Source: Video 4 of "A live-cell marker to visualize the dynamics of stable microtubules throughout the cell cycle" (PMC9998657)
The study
The authors make a fluorescent probe, StableMARK, intended to show the stable subset of microtubules in living cells, and test what it labels, whether it disturbs the cell, and how the labelled microtubules behave. The probe is a truncated human Kinesin-1 (residues 1-560) with the G234A "rigor" mutation, which makes it unbind from microtubules very slowly, fused to two copies of the green fluorophore mNeonGreen.

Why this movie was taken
It is part of the description of individual labelled microtubules in live U2OS cells (human cell line) expressing the probe; no drug treatment is mentioned. At low expression the probe decorates microtubules as speckles, which can serve as reference marks along a filament. Single panel, StableMARK channel only, shown dark on a light background. TIRF microscopy, so only the region near the coverslip is seen. One frame per second for 45 s; clock in min:s. No scale bar is visible in the frames supplied, and the scale of this file is not stated.

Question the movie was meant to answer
What, if anything, happens to the position, shape and length of the labelled microtubules over 45 s?

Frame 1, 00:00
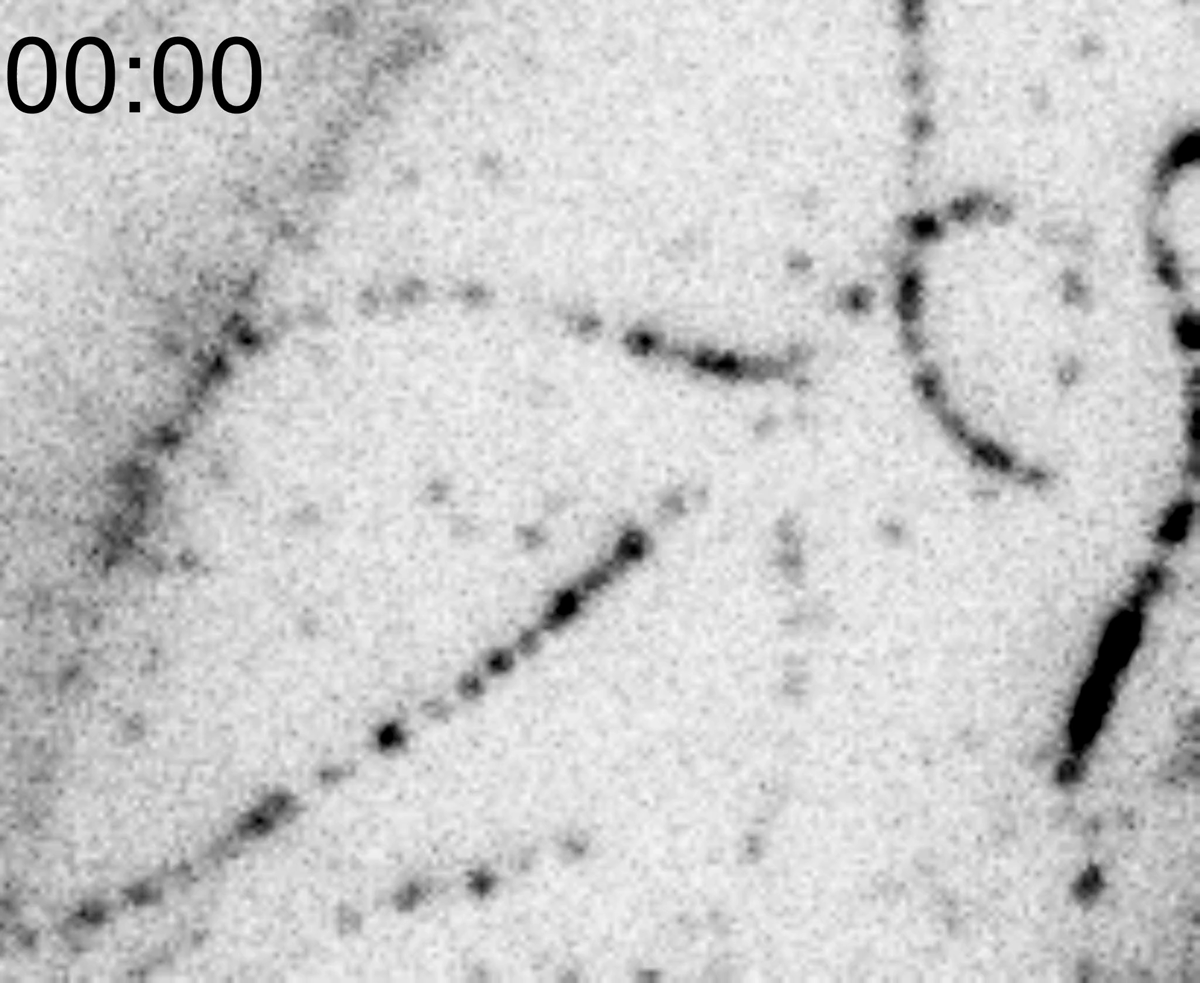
Stable microtubules near the base of a U2OS cell are marked here by StableMARK, a rigor kinesin-1 that grips the lattice and lets go very slowly. Microtubules are stiff tubulin polymers. Most in cultured cells turn over within minutes as their plus ends grow and shrink, while a long-lived, often acetylated and detyrosinated minority persists and is preferred by kinesin-1 [PMC2749942]. Because sparse probe binds at irregular intervals, each filament carries its own speckle pattern. Speckles that travel together would mean the whole lattice is sliding, a change in their path would mean bending, and loss or gain beyond the last speckle would suggest a change in length.

At the start, the labelled filaments are few. One long microtubule runs nearly straight and another arches. The open hook beyond the arch is probably not one sharply curled microtubule, which would be costly for so stiff a polymer, but two that overlap. A faint straight filament runs into the hook's back and would continue as its lower arm, while an isolated speckle lines the arch up with the hook's upper segment. One short, very dense stretch could be a bundle or locally crowded probe. Apparent ends remain ambiguous: the polymer may stop there, leave the TIRF layer, or continue unlabelled. A single frame cannot show whether anything is moving.

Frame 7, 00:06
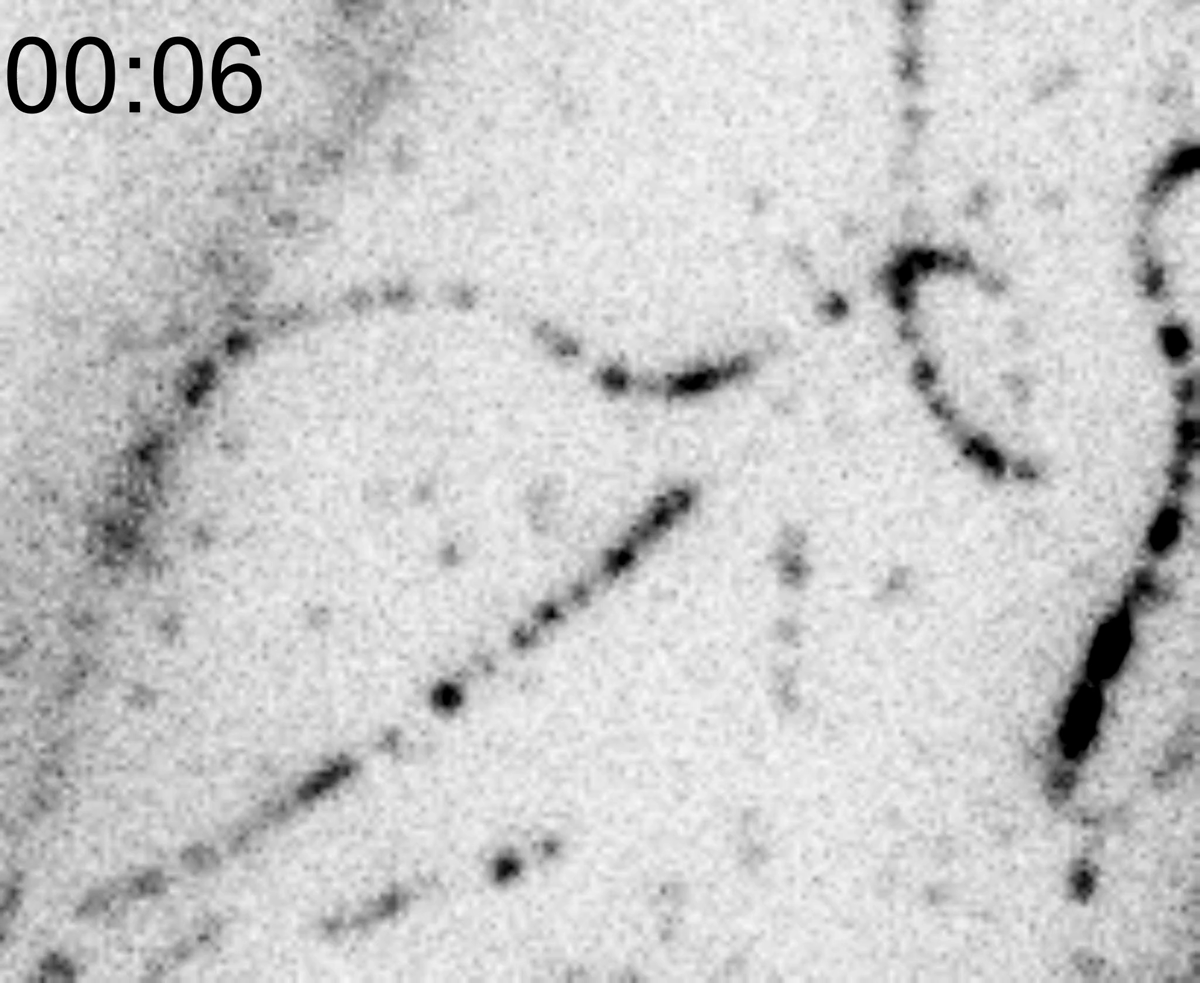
The straight microtubule is being pushed or pulled lengthwise through the cytoplasm. Its speckles advance toward the hook with their spacing almost unchanged, so the lattice itself is sliding, which end growth would not produce. Most of the travel occurs between about 00:01 and 00:03, then it nearly stalls. Neighbours move differently, ruling out whole-cell or stage drift. Such stop-and-go sliding probably reflects motors such as kinesin-1 or dynein engaging and releasing; the rigor probe cannot walk. Faint label ahead of its leading bright speckle is gone by 00:06, but shortening, probe loss and lifting out of the TIRF layer all remain possible.

The arched microtubule first eases forward, then is pulled back. Until 00:05 its trough flattens while the isolated speckle and the hook's upper segment advance. Within the next second its far speckles, the isolated speckle and the upper segment all jump back, the speckles before its crest slip back too, and the trough deepens beyond its starting bend. The shared timing supports the upper segment being the arch's far end. The hook's lower arm barely moves, as expected of a separate filament.

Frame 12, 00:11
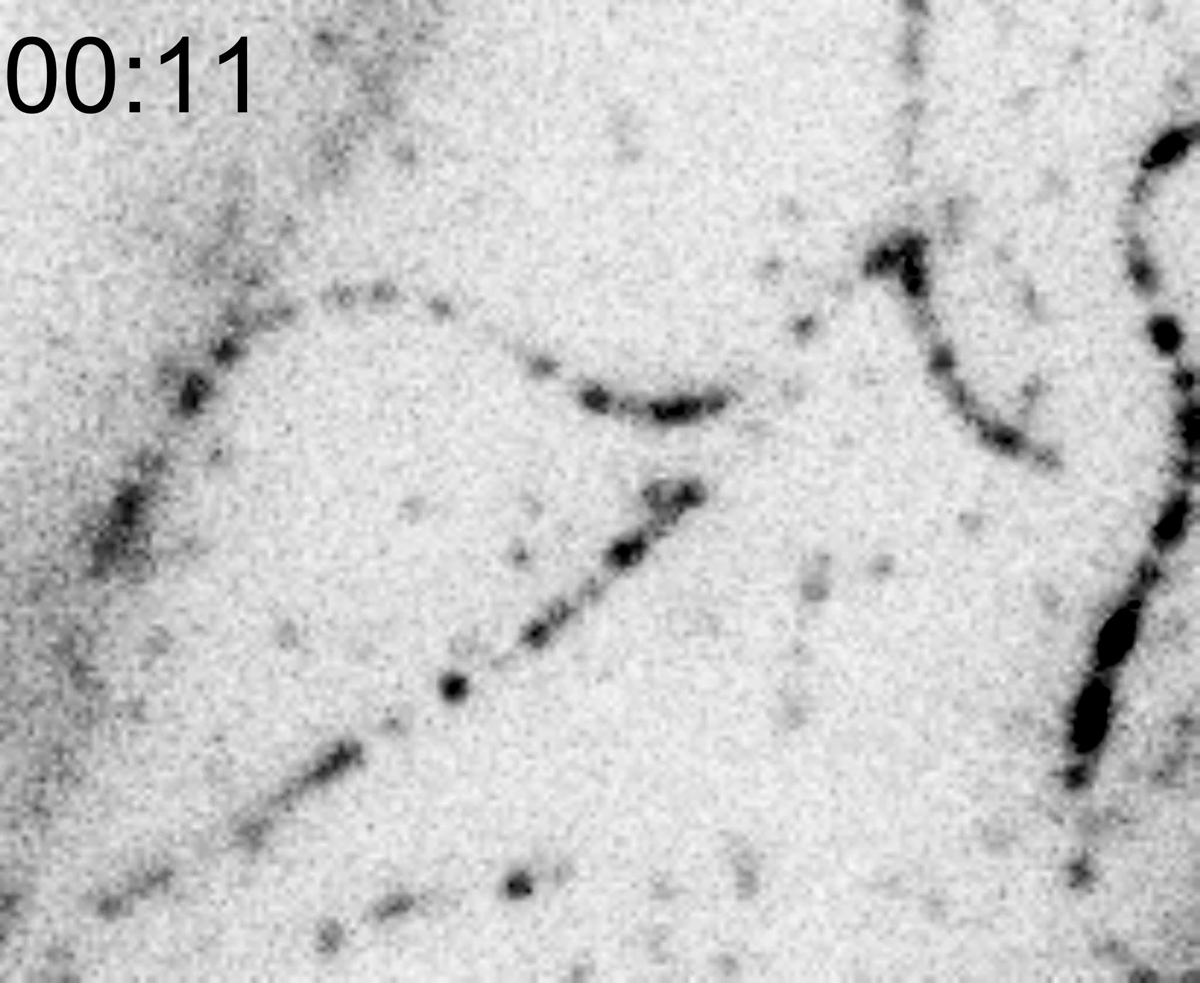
The hook opens because the two filaments that form it move separately. Its lower arm straightens slightly, while the label-rich upper segment retracts from the hook's open side and by 00:11 points back toward the arched microtubule, leaving a sharp peak. The arch's far speckles and the isolated speckle beyond them shift back as well, mostly between 00:08 and 00:09. They move farther than the speckles before its crest, and the trough deepens, as compression of the length between them would produce. Matching motion and faint label between them indicate that the upper segment is the arch's far end, although a second filament crosslinked to the arch would look similar.

The straight microtubule keeps creeping forward, its inner speckles advancing slightly while its leading end hardly moves. By 00:11 that end looks doubled, as if the tip were buckling against an obstacle, but a second short microtubule or newly bound probe is also possible. Nothing here demonstrates growth or shortening.

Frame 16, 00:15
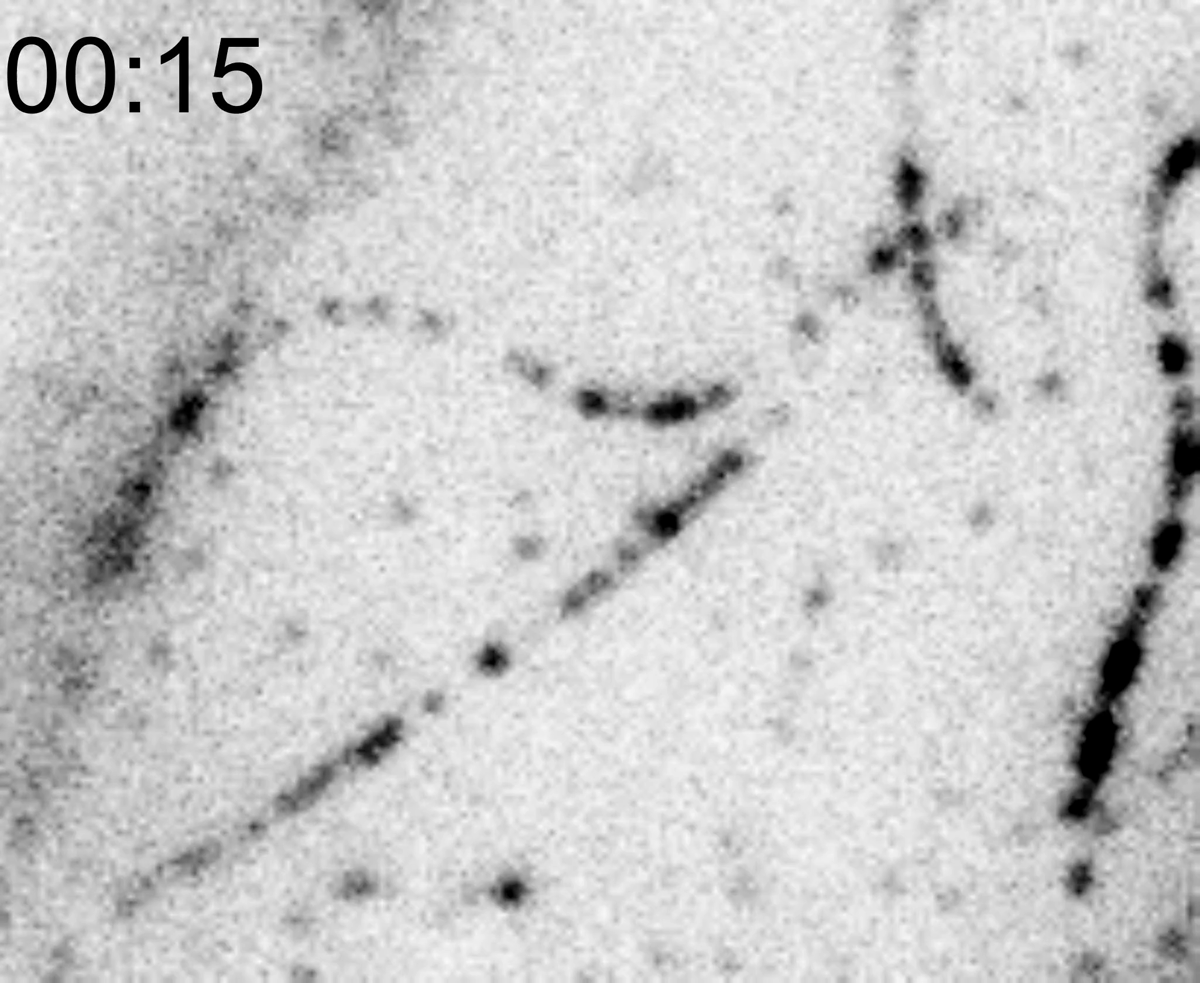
The hook's lower arm is now sliding lengthwise as an intact lattice. Mostly between 00:13 and 00:15, its speckles and free end travel together toward the peak with their spacing preserved, so the retreating end is transport rather than depolymerization. Dense label emerges beyond the peak along a faint filament, which may be a track against which motors pull it, or the sparsely labelled continuation of the same microtubule. The speckle on the arch side of the peak stays put and the arch's trough barely moves, so the arm and the arch are separate filaments that cross.

The straight microtubule is nearly stationary until 00:14, then its whole speckle pattern jumps forward within a second, as if motor force overcame a restraint. Its tip had already become single, so any tip buckling was brief. Meanwhile the heavily labelled filament slips gradually in roughly the opposite direction to the arm, favouring local forces over common drift.

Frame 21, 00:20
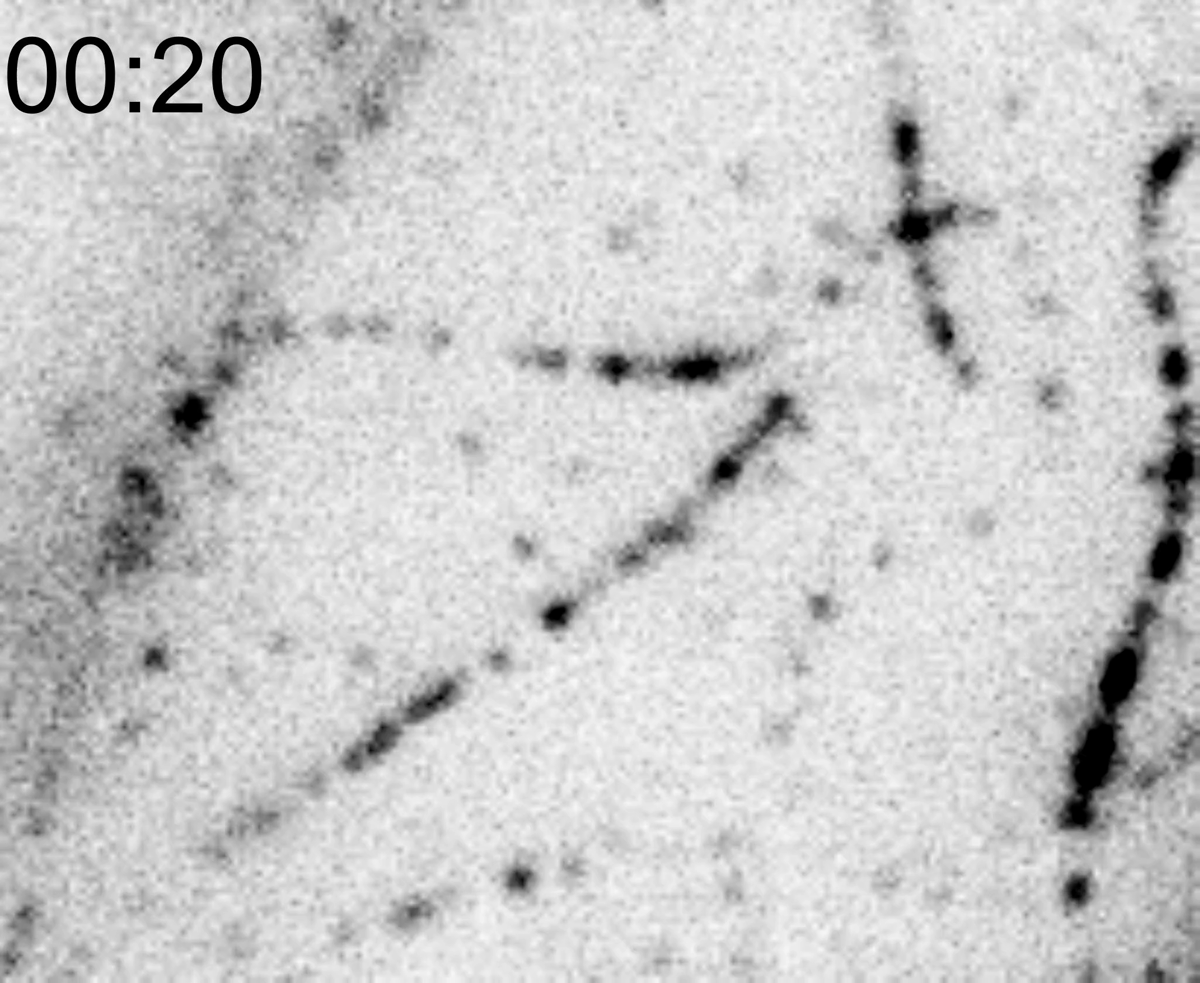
The arched microtubule is releasing its buckle. Its crest sinks and its trough rises and flattens, while its far speckles jump away from the near part mostly between 00:18 and 00:19. Their spacing along the filament barely changes, so stored bend straightens out without needing polymer growth. Relief of compression or a pull on the far end would both do this. The isolated speckle and the label at the peak move with the arch, and label now extends beyond the crossing, as expected if the arch's far part passes across the arm.

That arm, now the crossing filament, keeps sliding lengthwise and straightens, speckles and free end together. The straight microtubule leaps again before 00:16, stalls until about 00:18, then creeps on; its rear end follows its speckles, indicating transport, not treadmilling. The heavily labelled filament stops its slip and edges back until 00:19, then moves on again within a second. Its timing matches neither neighbour, consistent with separate forces on each lattice.

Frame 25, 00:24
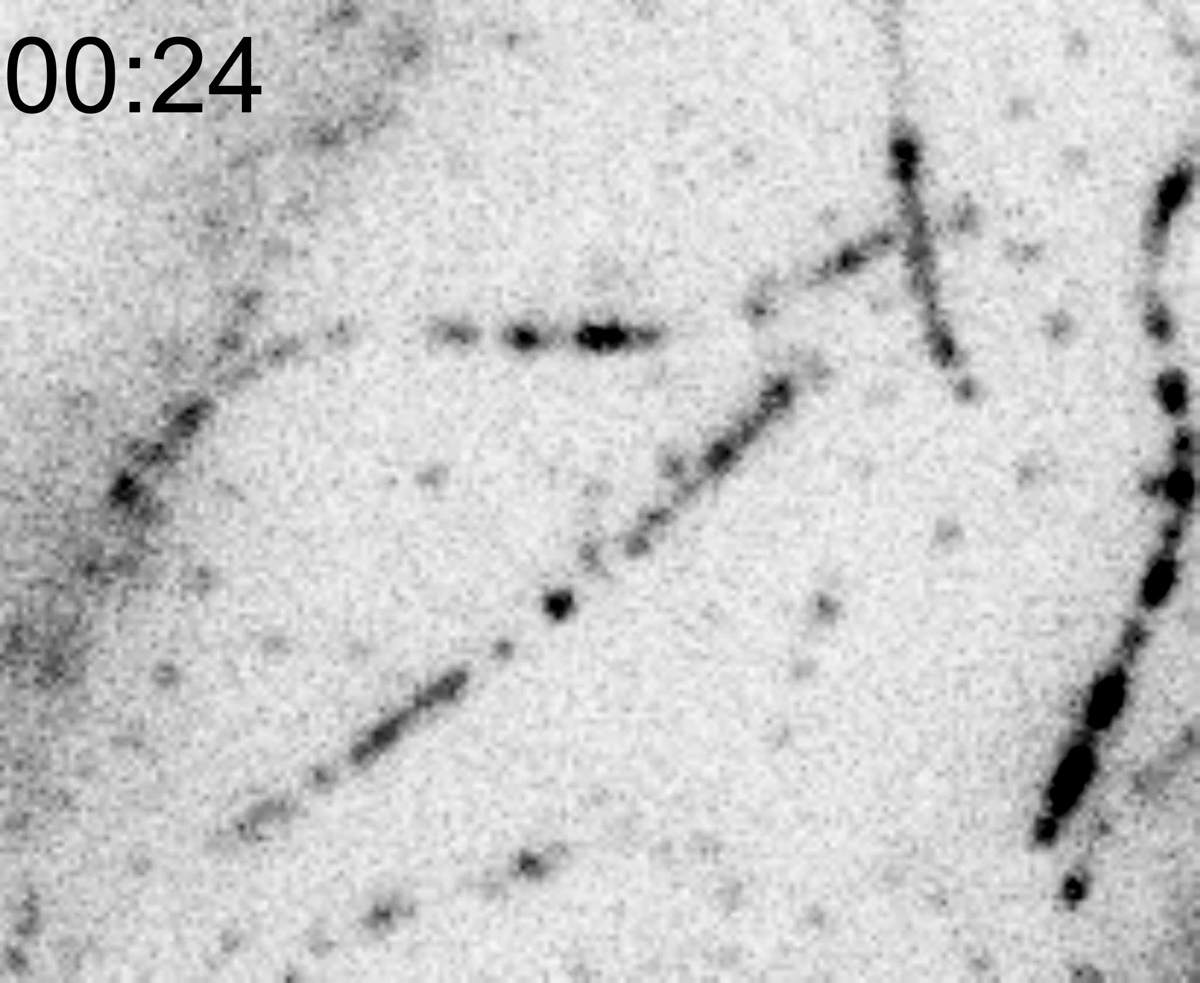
The arched microtubule reverses and slides back lengthwise along its own curve. Its dense far speckles, the isolated speckle and the label that sat at the crossing retreat together with their spacing largely kept, fastest between 00:23 and 00:24. Its trough pulls out almost straight and its crest rounds off, which suggests tension from the near end, perhaps from motors there, rather than the earlier relaxation. The small speckles on its crest move back by about as much. The brighter speckles in the diffuse label past the bend hold their places, so they probably mark another filament or an anchored site that the arch slides past.

The dense label leaves the crossing while the lower arm stays, confirming that two filaments cross and are not firmly locked. The arm itself has stopped advancing and slips back slightly, free end included.

The straight microtubule pauses, shifting only a little sideways. The heavily labelled filament keeps gliding in its earlier direction past a stationary nearby speckle. These independent motions favour local forces, and nothing requires growth or shortening.

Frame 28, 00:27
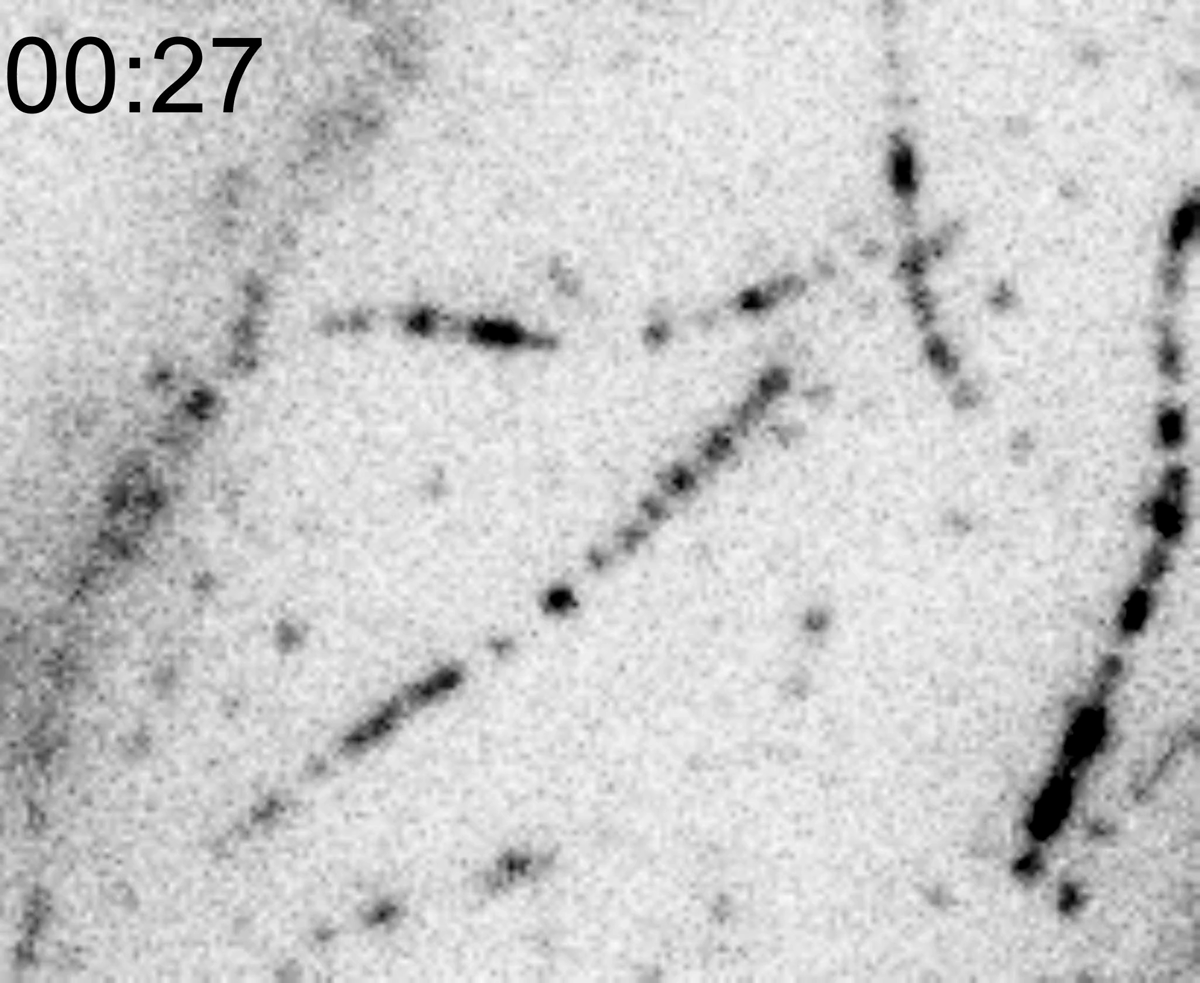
The arched microtubule keeps being hauled back along its own path, and the pull then eases. Its dense far speckles, the isolated speckle and the label that was at the crossing all shift about equally, quickly until 00:26 and hardly at all by 00:27. This preserved pattern means that one intact lattice is sliding around its bend. Faint label that traced the curve at 00:24 is lost against the diffuse label near the bend, so where the near part goes, and what pulls it, cannot be seen. Motors there, probably dynein or kinesin, remain the likeliest source; a stall would fit their release or a new restraint.

The crossing filament slips back only slightly and bows gently, showing that it is barely dragged by its neighbour. The heavily labelled filament glides on as a unit, fastest after 00:26, and its end draws level with the nearly stationary speckle. The straight microtubule stays paused; its beadier label alone cannot show growth or shortening.

